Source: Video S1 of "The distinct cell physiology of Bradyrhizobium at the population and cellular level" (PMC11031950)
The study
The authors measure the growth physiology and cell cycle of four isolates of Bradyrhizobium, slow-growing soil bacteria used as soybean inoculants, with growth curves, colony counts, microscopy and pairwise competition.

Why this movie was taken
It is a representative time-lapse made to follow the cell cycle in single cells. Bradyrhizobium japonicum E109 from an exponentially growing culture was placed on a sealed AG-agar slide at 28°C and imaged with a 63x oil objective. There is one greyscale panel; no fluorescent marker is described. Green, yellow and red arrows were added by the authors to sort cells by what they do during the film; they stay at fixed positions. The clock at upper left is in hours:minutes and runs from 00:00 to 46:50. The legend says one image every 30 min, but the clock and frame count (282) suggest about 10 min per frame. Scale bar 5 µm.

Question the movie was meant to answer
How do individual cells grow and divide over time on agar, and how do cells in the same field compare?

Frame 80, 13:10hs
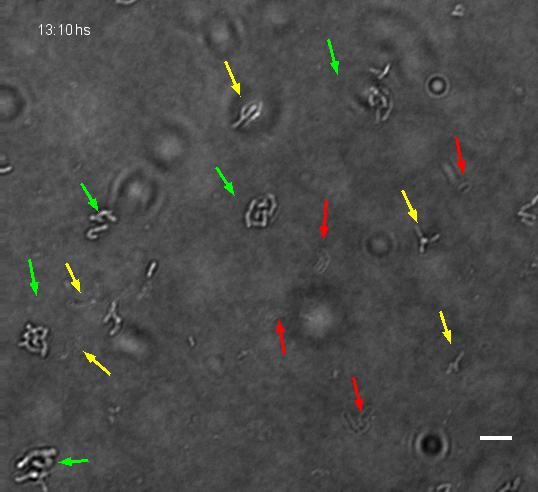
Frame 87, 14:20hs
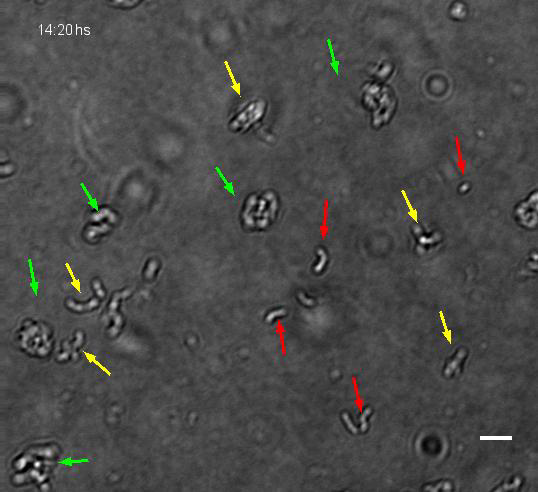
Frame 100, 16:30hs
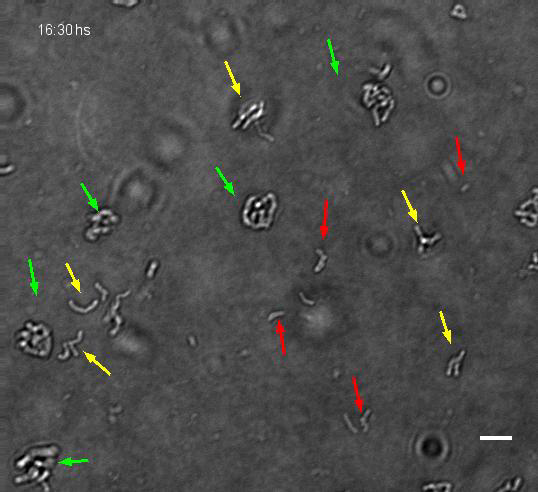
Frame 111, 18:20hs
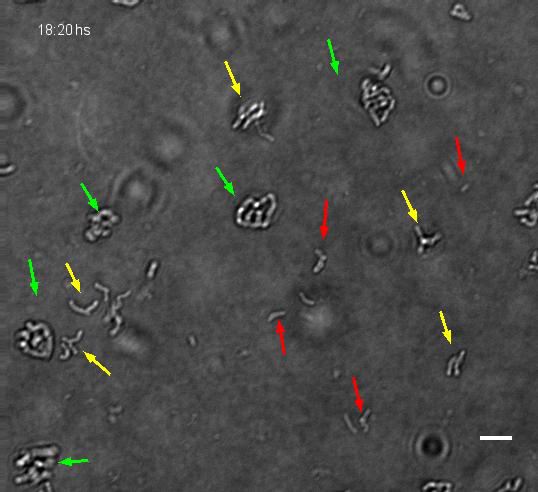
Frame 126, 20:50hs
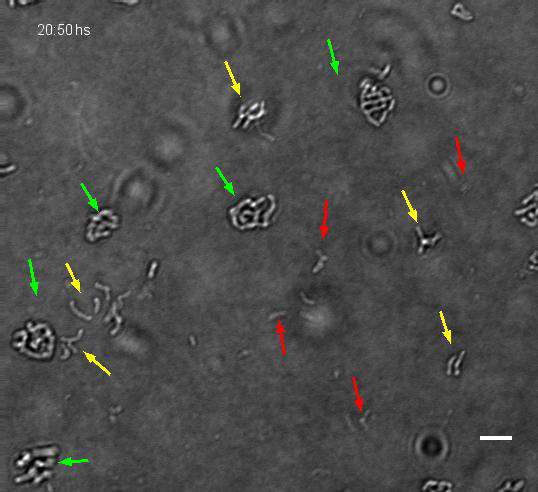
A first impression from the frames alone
Unequal sisters repeatedly have unequal fates: the longer divides again, the shorter stalls. Frames and earlier measurements: the 11:30 split left daughters of about 4.2 and 2.4 µm. The longer divided at 19:10; the shorter took until about 28:00. The 19:10 split left about 4.5 and 2.5 µm; the longer divided by about 24:00, while the shorter stayed near 2.5 µm. The same rule holds over two generations of isolated cells on the same agar. Knowledge: in related Hyphomicrobiales, pole-restricted growth can give unequal daughters. Inference: size alone may not explain it, because the short 19:10 daughter barely elongates at all, suggesting an inherited state such as pole age or delayed chromosome replication. Only one lineage resolves this.

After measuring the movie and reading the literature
Shorter bacterial sisters divide later than longer ones
In four sister pairs from two small families of a slow-growing soil bacterium, the sister born longer divided first every time, but the shorter one truly failed to grow while its sister grew in only two pairs, and one of those later grew quickly.

The tests that would settle the cause cannot be run: there is one movie, no DNA or pole marker, and no z-stack. What follows rests on four sister pairs from two families.

Bradyrhizobium elongates mainly from one pole, so its daughters need not be alike. In the named family, three divisions left daughters of 3.9 and 2.4, 4.2-4.3 and 2.3, and 3.0 and 2.2 µm, and each time the longer divided first. In the lower-left family, sisters of about 2.4 and 1.5 µm, the same order in all five segmentation settings, split at frames 66-70 and 98-104. That is 4 of 4. A fifth pair was unreadable and could be a counterexample.

The stronger claim, that short sisters stall, does not hold as a rule. The first short sister was flat before about frame 90 while its sister grew, then grew at 1.86 % per frame, faster than its sister, and stopped again from 110 to 157. The second did not grow (-0.01 ± 0.19 %/frame) in the window in which its sister grew about 1 %. In the third pair neither clearly grew at first, and over longer windows the short one was slightly faster. So a short-sister growth contrast was seen in 2 of 3 measured pairs, and lasting silence in 1. Because the whole family slows, late silence cannot be credited to birth size.

An inherited pole state is untested. From positions, the shorter piece carried the younger pole in 2 of 3 readable divisions and the older in the other. Length and pole age are confounded.

The paper reports unequal daughters, bursts and quiescence, and strong polar label, but no sister comparison in the text, Figs 3, 5 and 6, or supplement text; the Fig. S5 image could not be opened. In Agrobacterium, the daughter with the former growth pole is already known to be shorter and delayed; in Caulobacter the smaller daughter has a slow-growth G1. One Bradyrhizobium population study points the other way, with the smallest-cell fraction growing fastest. This is a new case of a known kind, with an unusually long delay in two cells.

The printed clock is probably threefold too fast: 282 frames at the stated 30 min is 5.9 days, matching the stated 5 to 6 days (inference). D1 intervals would be about 22 and 45 h.

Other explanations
1. Size alone (a common division length or added length), about 25% as the whole account. For: a shorter cell needs longer; D1-short grew well once started. Against: D2-short has no growth while its sister grows ~1 %/frame, one cell only.

2. Whole-family loss of growth with size-reducing divisions: about 50% likely to contribute, about 12% as the whole account. For: authors class it as a family with few division rounds; D1-short is flat from frame 110 to 157; both D3 cells nearly flat; birth lengths fall each round; the source also reports E109 median length falling from day 0 to day 6. So silence of D2-short after ~144 is not specific to short sisters. Against: D2-long still grew in 117-142, and the early D1 contrast precedes the slowdown.

3. Tilt, focus or threshold artefact, about 5%. Against: D2-short is flat at three thresholds over 26 frames, and rotates in plane. Tilt is not excluded without z-stacks.

4. Chance order in few, related pairs: about 6% one-sided even if all four were independent.

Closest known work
Nearest: PMC5553026 (opened), Agrobacterium. The daughter inheriting the former growth pole is a median 12% shorter and segregates chromosome I on average 17 min later; siblings with the old pole rapidly re-enter division. Same: pole, length and delay linked, with markers. Left as new here: only the case in B. japonicum and the size of the effect (birth-length gap about 30-45%, delay tens of frames), from four pairs without markers.

PMC11474046 (opened), Caulobacter: smaller daughter grows more slowly through a longer G1; it states that smaller daughters of Sinorhizobium, Agrobacterium and Hyphomonas start replication later. Differs: species, evidence.

PMC11996625 (opened passages), B. diazoefficiens: density fractions differ in length and generation time and authors suggest dimorphism by asymmetric division. Against the reading here: its smallest-cell fraction grew fastest. It has population data, no lineages in the passages read.

PMC5349176 (opened), Brucella: asymmetric division site, cell-cycle arrest on infection.

PMC7822825 (abstract only): Sinorhizobium elongates at new poles. Searches did not return Methylobacterium pole-age work.

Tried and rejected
Right yellow family, first division: the profile dip gives 1.3-1.6 µm upper and 2.4-2.7 µm lower. Close-ups show overlapping cells and the dip may not be the septum. If it is, this is a counterexample, because the upper cell split first (~119-126 against ~130). Left out for this reason, so 4 of 4 could be 4 of 5. Its next split leaves a ~0.8-0.9 µm end piece (thresholded) near-constant to frame 186; not counted.

Lower-left second division (~2.25 and ~1.8 µm at frame 70): longer reaches ~3.9 µm, shorter seems static, but overlap blocks lengths; not counted.

The word "stalls" as a rule for short sisters: rejected, because D1-short grew at 1.86 %/frame and D3-short was not slower than its sister.

Following D2-short to the film's end: failed, cells touch. Green colonies too crowded; red cells gave no clear division. Some crops in checks missed their target and were not used. Checks were centred on the lower-left family.

